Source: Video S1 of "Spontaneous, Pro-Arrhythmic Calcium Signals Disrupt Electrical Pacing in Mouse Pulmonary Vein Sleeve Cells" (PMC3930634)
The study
Pulmonary vein sleeve cells (PVCs) are heart-muscle-like cells that ensheath the pulmonary vein. The authors cut lung slices about 180 µm thick from 8–12 week-old female BALB/C mice, in which the PVCs are disconnected from the heart's pacemaker, and study calcium signals, contraction and the response to electrical field stimulation (EFS).

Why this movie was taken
It is part of the basic description of contraction in the vein. It is a single phase-contrast view of a pulmonary vein in cross section, with no fluorescent marker; grey levels do not report calcium. A printed label reads "no EFS" at the start and "1 Hz EFS" at the end. EFS pulses were 40 V, 10 ms. Images were acquired at 15 frames per second; the file has 300 frames, about 20 s if none were dropped. No clock or scale bar is visible, and no structures are labelled. Experiments shown in the paper were done at room temperature (20°C).

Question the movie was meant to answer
How, if at all, does the vein move without EFS and during 1 Hz EFS?

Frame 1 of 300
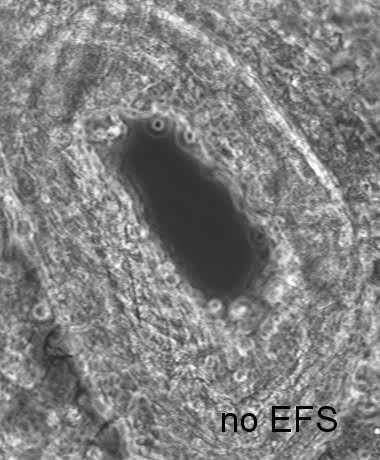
The vein wall here is largely a sleeve of heart-like muscle. Around the open lumen, a thick wall of fibrous tissue runs in roughly concentric bands, the arrangement expected of PVCs wrapped around the vessel. The rounded cells on the luminal edge are probably endothelial or trapped blood cells, and the tissue outside the wall is the lung that tethers it. Phase contrast identifies none of these cell types by itself.

In the intact animal, action potentials spread from the atrium into the sleeve through gap junctions. In cardiac muscle generally, depolarisation opens L-type calcium channels, and that entry triggers ryanodine receptors to release more calcium from the sarcoplasmic reticulum. Calcium binds troponin, the sarcomeres shorten, and reuptake and extrusion then let them relax. A circumferential sleeve working this way should squeeze the lumen.

Slicing has removed the pacemaker input, so any beating before EFS must arise within the slice. Spontaneous calcium release is one candidate, and is of interest because pulmonary vein sleeves can start atrial arrhythmias. The 1 Hz pulses will then test whether the PVCs can be excited together and follow an imposed rhythm.

At present the sleeve is unstimulated and the lumen is open and elongated, perhaps from an oblique cut. One frame cannot show whether the muscle is resting or mid-contraction, so this is only the reference shape.

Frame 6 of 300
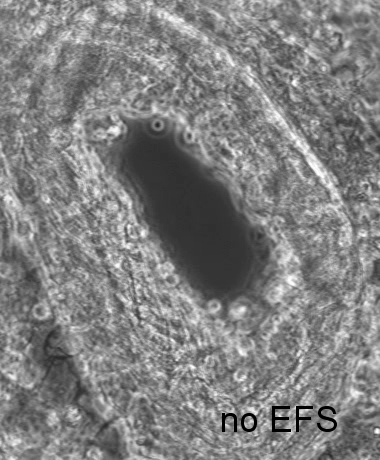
The sleeve makes no coordinated contraction over this third of a second without EFS. The lumen keeps its shape and width, and the fibrous bands hold their positions against the surrounding lung. The cells at one end of the lumen shift only very slightly, too little to distinguish a weak local twitch from tissue drift.

A cardiac twitch at room temperature usually develops and relaxes over several hundred milliseconds, so a vein caught mid-beat should have moved noticeably by now. The shape in the first frame was therefore probably the wall between beats, although steady tone cannot be excluded.

Stillness does not show that the PVCs are quiet inside. Individual cells could release calcium from the sarcoplasmic reticulum out of step with one another, and their small, scattered shortenings would largely be absorbed by relaxed neighbours and connective tissue. The interval is also too short to rule out slow spontaneous beating.

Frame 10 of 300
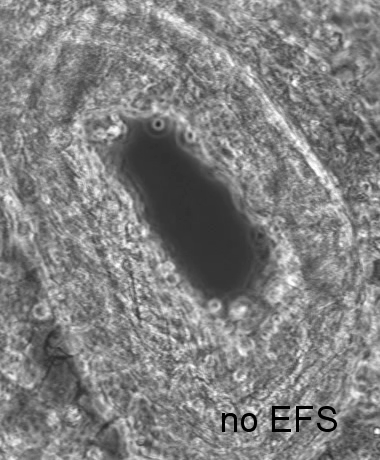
The sleeve still makes no coordinated contraction without EFS: over about a quarter of a second, the lumen keeps its width and outline. Within one flank of the wall, the fibrous texture and a narrow dark cleft between bands look slightly different, while the rounded cells on the nearby luminal edge barely move. If this is real tissue movement, a few PVCs may be shortening or relaxing locally while their neighbours stay put. Such small shortening would pull on adjacent fibres without narrowing the vein. The change is close to the limit of what can be followed, however, and a slight focus change could also alter phase contrast in a thick slice.

Repeated movement of the same patch, at different times from other patches, would support local activity more strongly. Together with the preceding third of a second, the record now covers only about 0.6 s, so slow spontaneous beating remains possible.

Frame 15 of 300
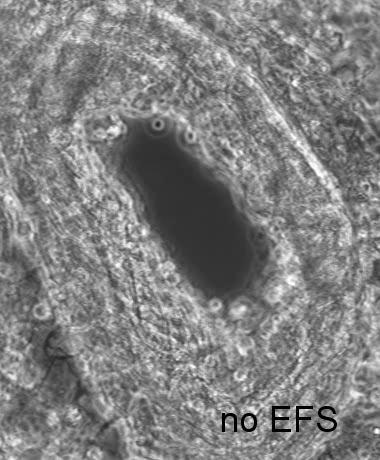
A group of PVCs in the flank beside one end of the lumen is probably shortening on its own, while the sleeve as a whole still does not beat. The flank's fine bands creep toward the lumen over this third of a second, continuing the drift of the last interval, and the rounded cells at the nearby end of the lumen are carried inward by a similar small amount. The middle of the opposite wall stays nearly still. The movement is only about half a per cent of the lumen's width, and the fibres do not become sharper, so it is displacement rather than refocusing.

This is the same flank suspected in the last interval, and the surrounding lung does not move with it, which argues against drift of the whole slice. Passive tugging from deeper tissue remains possible. Calcium release confined to a few cells could produce such a movement, with their force taken up by stretching relaxed neighbours. The record now spans nearly a second, still too short to exclude slow whole-vein beats.

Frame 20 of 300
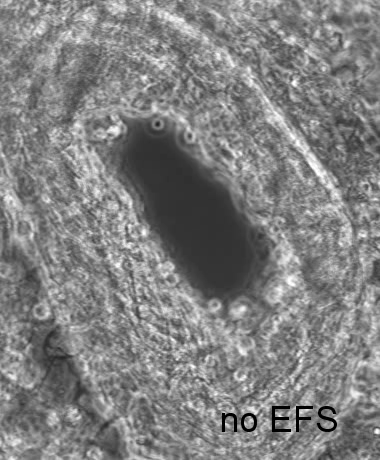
The sleeve still does not beat as a unit, but small movements now appear on both sides of the vein, which fits scattered PVC activity better than one active patch. Over this third of a second, the luminal border of the previously quiet wall changes contour slightly, while the outer fibrous band and the lung beyond it hold their positions. In the first flank, the fibres keep rearranging and the dark clefts look somewhat less distinct, perhaps as cells there relax. Nearby rounded luminal cells shift only minimally, and the lumen does not clearly narrow.

Probably, different PVCs are releasing calcium and shortening out of step, each pulling on inactive neighbours, so their forces do not add into a squeeze. Passive pull across the wall or slight defocus could also produce changes this small, and phase contrast cannot show the calcium release. About 1.3 s have now passed without a whole-vein twitch, making spontaneous beating near 1 Hz unlikely, though slower beating is still possible.

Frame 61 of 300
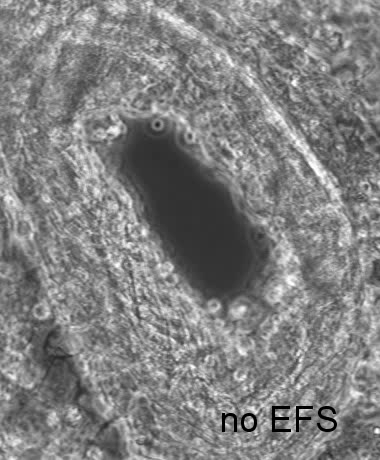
The sleeve now twitches weakly in parts, still without a whole-vein contraction and without EFS. In the 2.7 s since the last note, the wall and rounded cells at the upper end of the lumen are drawn inward and recoil twice, near frames 25 and 55, by 1–2% of the lumen's width. Cells at the lower end move inward at about the same times, so the lumen closes by roughly 2–3% in area and reopens. One flank is displaced outward during the first of these, and other parts of the wall make their own inward movements in between, so the sleeve is not shortening as one unit. The lumen returns to its earlier size, with no lasting change in tone.

The lung away from the vein hardly moves, so these are movements of the wall itself. They fit groups of PVCs shortening together briefly and stretching relaxed neighbours, probably after spontaneous calcium release from the sarcoplasmic reticulum that fails to recruit the whole sleeve. In isolated rat pulmonary vein cells, spontaneous calcium waves are more frequent than in left atrial cells (PMC5818479). Phase contrast cannot show whether calcium waves cause the movements here. This weak, partial activity is the baseline for EFS.

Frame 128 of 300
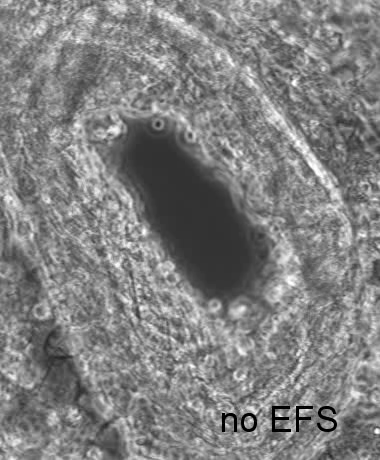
The sleeve still makes no whole-vein beat 8.5 s into the recording, but different parts of it keep moving out of step without EFS. Over the last 4.5 s the upper end of the lumen is drawn inward and recoils near frames 78, 97 and 119, while the two flanks move inward near frames 68–71 and again at other times. Near frame 68 the flanks close in while the ends move outward, so the lumen becomes slightly narrower and slightly longer, and its area changes by only 2–3% or less. The movements are 1–2% of the lumen's width, and each reverses.

When one part moves inward another is often pushed outward, which fits local PVC groups shortening against relaxed tissue rather than focus drift or a pull from the lung, which hardly moves. The upper end repeats at fairly similar intervals, about 19–23 frames, so one group there may be active again and again. Probably its activity does not depolarise enough neighbours through gap junctions to act as a pacemaker for the sleeve. The lumen's return to the same shape argues against contracture developing, but not against steady tone present from the start. It also cannot show whether the whole sleeve can be excited together; EFS will test that.

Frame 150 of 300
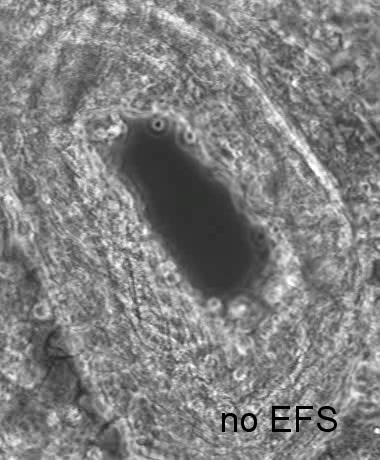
The sleeve stays without a whole-vein beat through this further 1.5 s without EFS, about 10 s into the recording, but parts of it still move on their own. The rounded cells at the lower end of the lumen shift inward near frame 136, and the upper end follows near frame 141, each by about 1% of the lumen's width. The lumen closes by about 2–3% in area and reopens, while much of the lower wall beyond it scarcely takes part.

This is probably another partial contraction: some PVCs shorten within a few hundred milliseconds of each other, but too few, or too loosely timed, to pull the whole wall in. If calcium release is behind it, it has stayed local or travelled slowly from cell to cell; phase contrast cannot tell these apart. Because the vein keeps returning to the same open shape, no contracture is developing, though steady tone from the start remains possible. If the sleeve is largely relaxed, EFS should narrow the lumen; if it is already strongly shortened, little further movement would be possible.

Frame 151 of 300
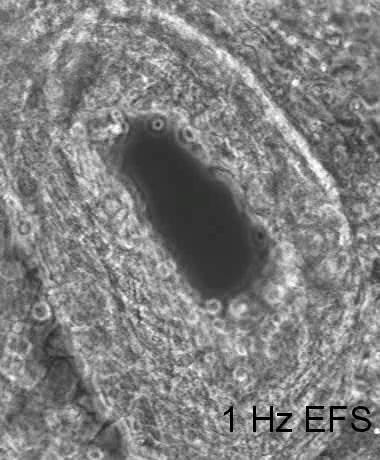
The sleeve enters the paced part of the record with its lumen almost the same size and shape, so no contraction can be read from this step. Fibre texture changes abruptly throughout the wall and in the surrounding lung as the label switches to 1 Hz EFS, while the same rounded cells stay at the luminal edge. A sleeve twitch should instead draw the wall inward; this pattern fits a join between two recordings at slightly different focus, so the time between them is unknown.

Each 10 ms pulse should depolarise many PVCs almost together, replacing the missing pacemaker input. If they are excitable, sodium and then L-type calcium channels should open, and ryanodine receptors release stored calcium in step, so that their forces add. Where this frame falls between pulses is unknown, so it may be rest or part of a beat. Lumen width should be compared within the EFS segment, looking for narrowing about once a second.

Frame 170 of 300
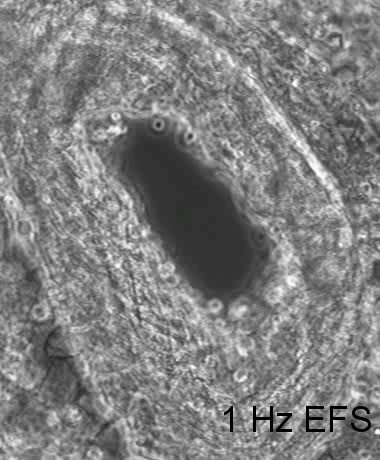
The sleeve now makes its first coordinated twitch under 1 Hz EFS. About 0.7 s into this segment, the rounded cells at the lower end of the lumen and the outer fibrous band on the adjacent flank have been drawn toward the lumen by about 5% of its width, and the upper end has moved the other way to meet them by about half as much. The lumen loses about 6% of its area. The displacement develops over 0.3–0.4 s and takes about 0.4 s to reverse, and the vein ends near its starting shape. The lung texture also changes early in the segment, so only the converging movement of landmarks counts as contraction.

Opposed parts of the wall moving inward together fit a pulse that depolarised many PVCs at once, so that calcium-triggered calcium release shortened them in step. Recoil would follow as SERCA and sodium–calcium exchange cleared the calcium. The return to the starting shape suggests the first EFS frame was near rest. One twitch in 1.3 s is compatible with 1 Hz, but following the pulses requires repeats at the pulse interval.

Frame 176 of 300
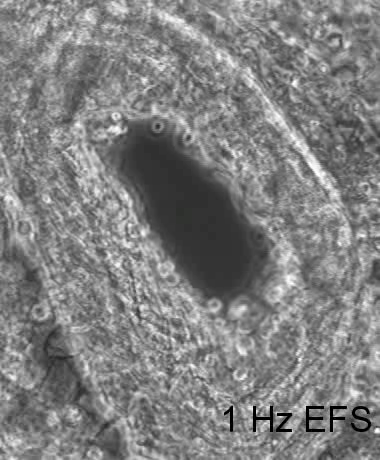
The sleeve finishes its recoil and rests between beats for most of this 0.4 s, then probably begins a second paced twitch at the very end. Lumen and wall hold almost still for about a quarter of a second. In the last one or two frames the rounded cells at the upper end of the lumen edge inward, a rounded cell at the lower end shifts slightly, and the fibres of the intervening wall look smeared, as moving tissue would.

This movement starts about 19 frames after the first twitch began. That is nearly 1.3 s at 15 frames per second, so either the effective frame rate is nearer 19 per second or the sleeve is not following at exactly 1 Hz. The pulse itself probably fell a fraction of a frame to a couple of frames earlier, since depolarisation, calcium release and cross-bridge attachment must come before visible shortening. During the pause the sarcoplasmic reticulum was probably refilling and its ryanodine receptors recovering, so that another synchronous release was possible. The displacement is still small, so it needs to grow and then recoil to count as a beat.

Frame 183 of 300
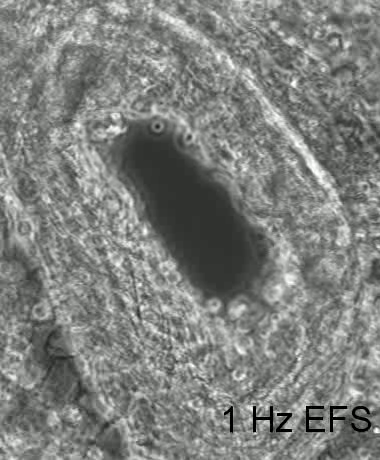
The sleeve completes its second paced twitch, so the movement at the end of the last interval was a real beat, and a strong one. Rounded cells at the two ends of the lumen converge, and the flank under the outer fibrous band shifts inward; the lumen loses about 12% of its area and 8–9% of its width. Displacement peaks about 0.2 s after the last frame, and by the end of this interval somewhat more than half of it has reversed, so the sleeve is still relaxing.

The opposed walls shorten together, peaking within about a frame of each other, unlike the unpaced movements, in which different parts went at different times. Many PVCs therefore probably released calcium in step. Whether the field excited each cell directly or gap junctions spread the impulse cannot be told, because conduction across this vein would probably take less than a frame. In mouse cardiac muscle SERCA does most of the calcium removal; here it probably ends the twitch, with stretched matrix and lung helping the recoil.

Two beats with peaks 18 frames apart, 1.2 s at the stated frame rate, fit regular pacing, but more are needed to show one-to-one following.

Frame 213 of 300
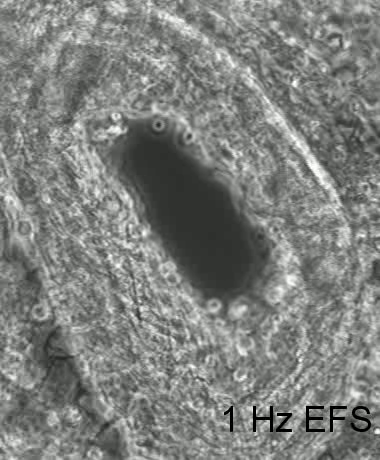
The sleeve makes another coordinated twitch and relaxes fully, so the PVCs are still responding to EFS with no sign of accumulating tone. From rest, the rounded cells at both ends of the lumen and the end of the outer fibrous band move inward, peaking after about 0.4 s with the lumen about 9% smaller in area. Half of the recoil follows within another 0.3 s and nearly all of it by about 0.5 s. The vein then rests for about 0.4 s, and in the last frame the lumen is just beginning to close again. Calcium is therefore probably cleared, and cross-bridges released, well before the next pulse. The lumen is larger than at the previous frame, which caught that beat during relaxation.

This is the only twitch between the two frames, and its peak lies 19 frames after the one before, with the next movement starting on the same schedule. A repeat this regular supports capture by the pulses. The match to 1 Hz still depends on an effective frame rate nearer 19 than 15 per second, so one-to-one capture remains unproven.

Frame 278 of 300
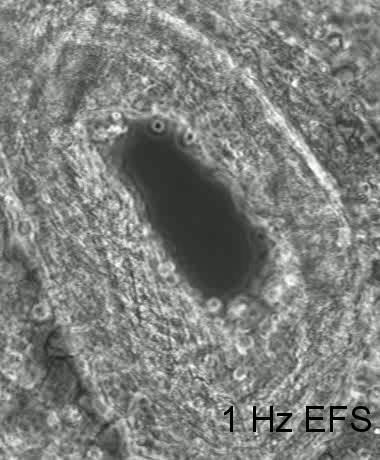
The sleeve keeps up its paced beating late in the EFS record, making four more twitches with none dropped and no build-up of tone. They peak near frames 217, 235, 254 and 273, that is every 18–19 frames, and after each of the first three the lumen reopens to the size it had at rest before. The first three each take about 10% off the lumen's area. The latest takes about 7%, with less inward movement at both ends and on the flank, and at the current frame it is mostly relaxed.

The steady return to rest suggests the PVCs are near a balance in which calcium entering through L-type channels at each pulse is extruded, probably mainly by sodium–calcium exchange, while SERCA reloads the stores. The weaker beat could mean that less calcium was released or that fewer PVCs joined in; some cells may have released calcium on their own shortly before and been refractory. One weak beat is not enough to call fatigue.

Such regular spacing is what pulses at a fixed interval would produce, and it equals 1 Hz if the true frame rate is near 19 per second.

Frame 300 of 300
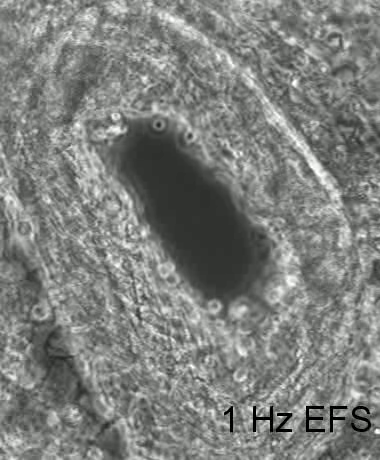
The sleeve finishes relaxing, rests briefly and makes one more coordinated twitch before the movie ends. Within about 0.4 s of the resting shape, the rounded cells at both ends of the lumen converge and the end of the outer fibrous band is drawn inward, taking about 8% off the lumen's area. About 0.5 s later nearly all of that movement has reversed. This beat is a little stronger than the one before, so the earlier weak beat was not the start of a steady decline.

This speed fits heart-like PVCs, shortening as calcium released in step reaches the sarcomeres and relaxing as it is pumped away. Vascular smooth muscle, also present in vein walls, usually contracts over seconds, so it is an unlikely source.

The spacing from the previous twitch is again 19 frames. The paced record holds eight twitches 18–19 frames apart with none missing, though without a pulse marker one-to-one capture is not proven. Overall, the vein shows small, local, out-of-step movements without EFS and repeated squeezes of the whole lumen with it. These twitches make a strong contracture before EFS unlikely: the PVCs probably lacked a common trigger.

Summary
The vein is wrapped in PVCs, heart-like muscle that squeezes the lumen strongly only when many cells shorten together. Without EFS (frames 1–150, nominally 0–10 s), the sleeve makes no whole-vein beat, but parts of its wall twitch weakly and out of step. The upper end of the lumen moves inward and recoils near frames 25, 55, 78, 97, 119 and 141; the lower end and the two flanks move partly at other times, sometimes in the opposite direction. Each movement is about 1–2% of the lumen's width, and the lumen's area varies by about 3% in all. The lung away from the vein hardly moves. These are probably single PVCs or small groups shortening against relaxed neighbours. The change at frame 151 is probably a join between recordings, so the delay before pacing is unknown.

Under EFS (nominally 10–20 s), the wall is drawn toward the lumen and recoils eight times, peaking near frames 161, 179, 198, 217, 235, 254, 273 and 292. The lumen loses 6–12% of its area each time. Each twitch rises over about 0.3–0.5 s and relaxes over about 0.5 s at the stated frame rate, without accumulating tone or steady fatigue. Probably each pulse depolarises many PVCs, calcium entry triggers release from the sarcoplasmic reticulum, and SERCA and sodium–calcium exchange then clear it. Phase contrast shows the movement, not these molecular steps.

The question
Without EFS, the vein moves only in small, local, irregular ways; with 1 Hz EFS, its wall twitches rhythmically as a unit and relaxes between beats. The movie answers clearly for coordinated contraction: no whole-vein beat in frames 1–150, eight afterward, 18–19 frames apart, with none missing. Parts of the wall that moved with little or no relation to one another before EFS move almost together during it; frame 179 is the strongest squeeze. The unpaced movements are real tissue movements, but their cause is not shown. Exact capture is also unproven: 19 frames is 1.27 s at 15 frames per second, and no pulse marker is shown. If beats follow 1 Hz, the effective rate is about 19 frames per second. In the paper's calcium movie, labelled 1 Hz and 30 frames per second, paced signals are about 32 frames apart, close to 1 s, so the mismatch is probably specific to this movie's frame timing.

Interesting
1. Before EFS the upper end twitches repeatedly, 19–30 frames apart, as if one group of PVCs there were active again and again. Between paced beats that end varies less in position, while the lower wall varies about as much as before. Pacing might reset this group, but the paper's calcium movie shows local calcium waves continuing between pulses, so I would not claim that pacing suppresses them. I am confident of the unpaced movement, unsure of suppression. Simultaneous calcium imaging and tissue tracking, with and without ryanodine receptor block, would test this.

2. Twitch size varies. The first beat closes the lumen least (6% of area) because the upper end moves weakly while the lower wall moves fully; the second closes it most (12%); the beat near frame 273 is weaker at nearly every site (7%). This could reflect variable store loading, or PVCs left refractory by spontaneous release just before the pulse. I am fairly sure of the variation, unsure of its cause. Longer recordings with pulse markers and calcium imaging could distinguish these.

3. The squeeze is lopsided. The lumen loses 4–9% of its width but only 1–3% of its length, and the flank under the outer fibrous band and the two ends travel much farther inward than the opposite luminal edge, which slides along the lumen more than it closes. The sleeve may be thicker or better aligned on one side, or the lung may hold the other side more firmly. I am moderately sure of the asymmetry, not its cause. Strain mapping with α-actinin staining, then cutting the tethers, would test it.

